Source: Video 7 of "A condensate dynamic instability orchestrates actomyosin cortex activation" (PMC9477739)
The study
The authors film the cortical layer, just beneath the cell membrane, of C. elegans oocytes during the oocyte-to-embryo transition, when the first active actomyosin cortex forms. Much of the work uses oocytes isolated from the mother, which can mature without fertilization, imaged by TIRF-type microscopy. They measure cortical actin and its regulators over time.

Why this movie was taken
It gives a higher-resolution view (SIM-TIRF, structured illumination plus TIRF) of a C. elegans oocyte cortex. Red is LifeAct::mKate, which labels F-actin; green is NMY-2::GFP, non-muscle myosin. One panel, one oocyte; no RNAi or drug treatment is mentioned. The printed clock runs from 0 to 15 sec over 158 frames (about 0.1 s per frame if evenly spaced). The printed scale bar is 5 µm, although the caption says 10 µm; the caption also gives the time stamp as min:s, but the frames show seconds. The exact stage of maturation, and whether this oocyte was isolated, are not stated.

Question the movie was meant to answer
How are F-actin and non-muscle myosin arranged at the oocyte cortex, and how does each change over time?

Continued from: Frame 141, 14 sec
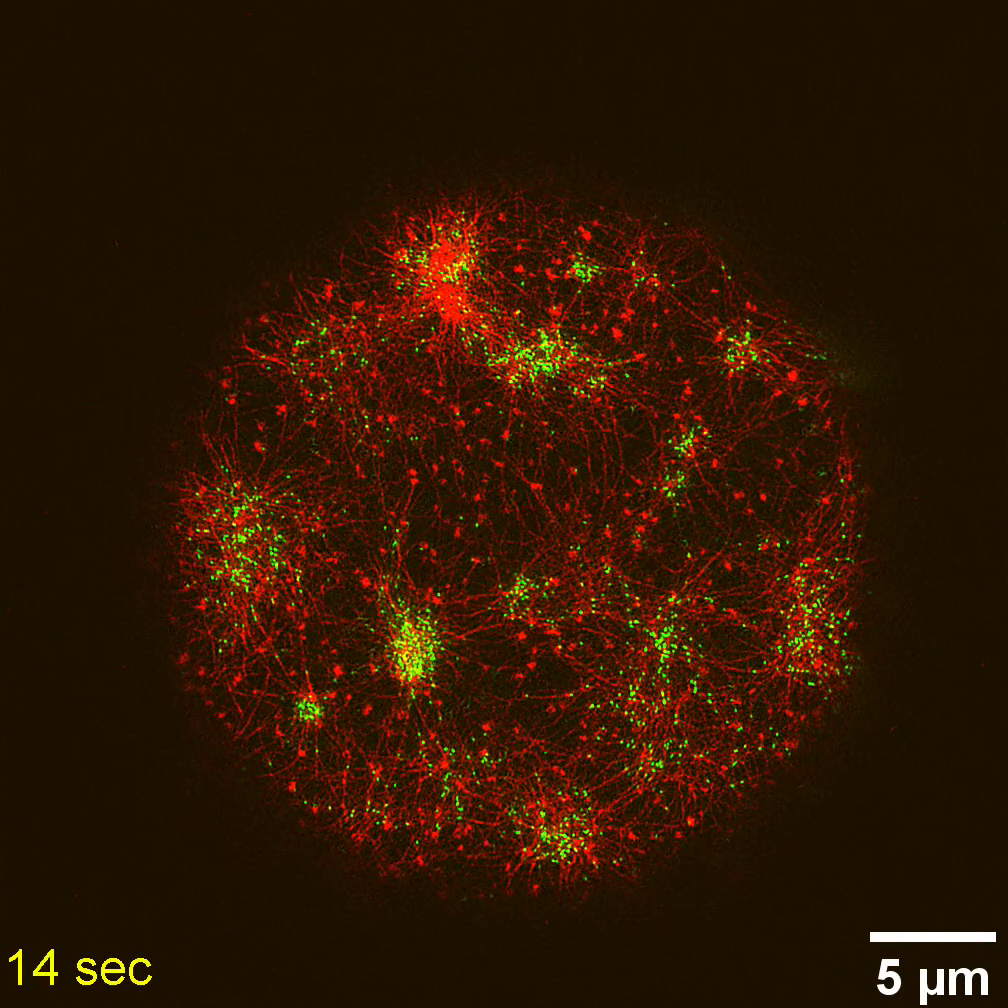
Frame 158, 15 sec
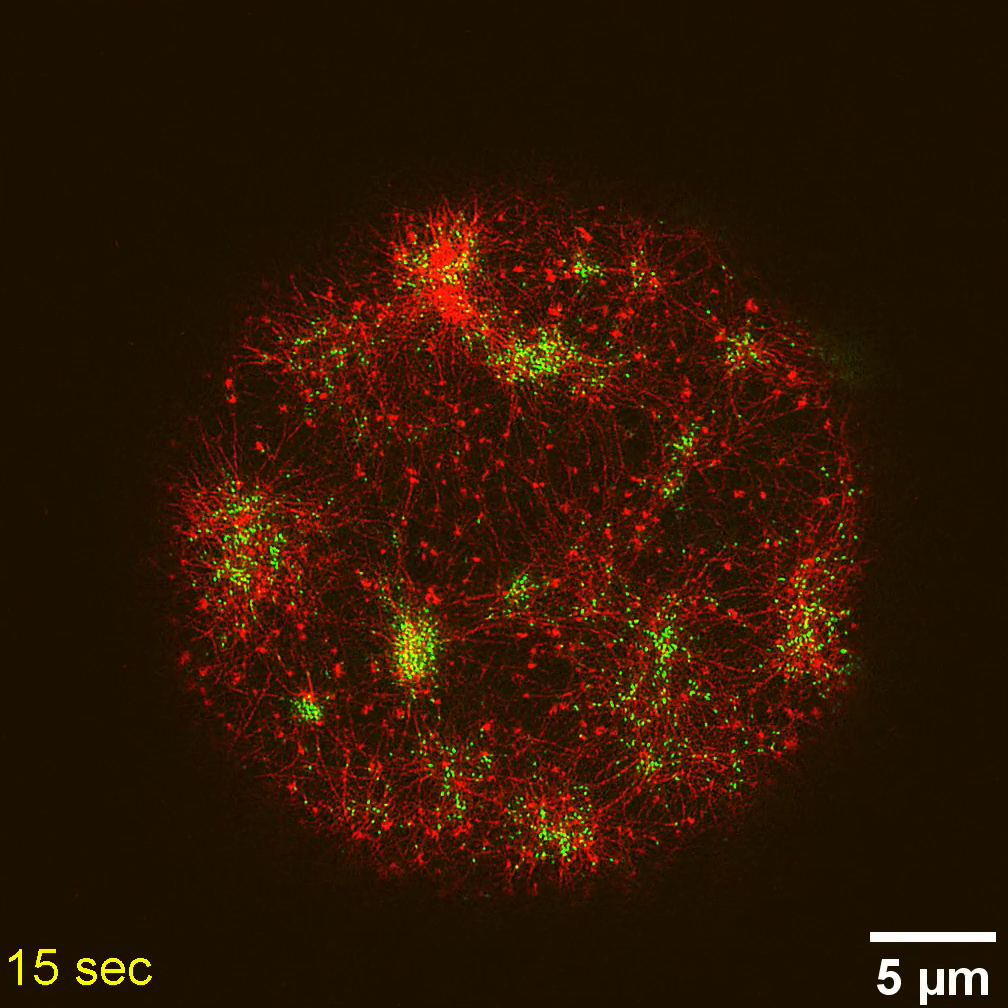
The cortex keeps its overall layout in this last second or so, but myosin continues to shift into the newest domains. Between the curved band and the lower-edge aster, NMY-2 puncta multiply and begin to lie among radiating filaments. The sparse domain between the edge beyond the band and the actin-dense patch also gains puncta, and a small new group brightens beside the fading knot. The edge domains stay full.

The older domains dim slowly. The curved band's core stays packed but weaker beside its nearly emptied tail. The small central focus fades a little to a narrow remnant, and the two clusters of the arc remnant remain small and close together. The cluster beside the actin-dense patch holds its puncta, though its actin mesh is thinner than a few seconds ago. The long filaments across the central cortex persist with little myosin on them.

Over 15 seconds, myosin foci assembled, contracted or emptied on separate schedules. The total NMY-2 signal at the cortex changed little, so losses and gains nearly balanced. That fits local, asynchronous control, probably through RhoA, which is not labelled here.

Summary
The oocyte cortex is an actomyosin layer in which NMY-2 minifilaments and F-actin form asters that assemble and dissolve on separate schedules. At 0 seconds, myosin was concentrated in a curved band, an opposite arc and several small foci, among long filaments and many compact actin puncta with little myosin. Between 0 and 6 seconds the focus on the band's outer side contracted, its actin and myosin sliding together at up to about 0.1 µm/s, while most of the cortex hardly moved. The central focus had faded by 2 seconds, and the band's hook and the arc then lost myosin largely in place. From about 4 seconds, dispersed NMY-2 appeared in formerly sparse cortex near both side edges, in actin that was already thickening. By 12 to 15 seconds these edge domains were full asters and other domains had assembled below the arc, beside the lower-edge aster and toward the actin-dense patch, while the band's tail and most of the arc were nearly empty. Total cortical NMY-2 signal stayed nearly constant, so myosin was redistributed. In embryos, pulsed RhoA activity drives this kind of local recruitment and loss; the same control probably acts here, but RhoA is not labelled.

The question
The movie answers this partly. The arrangement is clear in every frame: NMY-2 forms discrete puncta clustered in patches, while F-actin forms radial and bridging filaments, compact puncta and one large dense patch. The local changes are also clear. New domains gain actin first and myosin about 1 to 3 seconds later (4 to 14 seconds). Old domains shrink mainly because peripheral myosin disappears without travelling inward, with one clear exception that contracts. Fifteen seconds is about half the roughly 30-second period of myosin pulses in the zygote [PMC5354522], so no domain shows a whole cycle and the start and end of cortical activity are not seen. The frames don't separate minifilament disassembly from detachment. In the companion movie of an isolated oocyte, myosin patches and actin puncta coexist midway through cortex formation, so this oocyte is probably at a similar stage.

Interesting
First, actin leads myosin in all six growing domains, but the order of loss varies: actin thins first in the outer-side focus, the knot, the band's tail and core, and the upper arc, while myosin leaves slightly faster in the hook. Assembly may follow a fixed order and disassembly a local one. I'm fairly sure of the lead during growth, less sure about loss; single-molecule lifetimes and a RhoA sensor would test it.

Second, the compact actin puncta rise from about 180 to about 245 by 4 seconds and fall back to about 180, with roughly half of the first ones gone after 7 seconds. In the companion movie about four in five such puncta contain WSP-1, so most here are probably the same condensates. They may dissolve as asters and mesh spread, perhaps competing for actin; in embryos Arp2/3 restrains formin CYK-1 [PMC7279410]. I'm fairly sure of the turnover and unsure of the cause. Puncta counts with labelled WSP-1, with and without formin depletion, would help.

Third, the actin-dense patch keeps its actin throughout while its NMY-2 puncta about double. Dense F-actin patches in the companion movie hold far less WSP-1 than their actin would predict, which makes a giant condensate unlikely. It may be a large domain still recruiting myosin, or a specialized site such as a spindle-associated cap. Persistence is clear but identity is a guess; chromosome and Arp2/3 labels would test it.

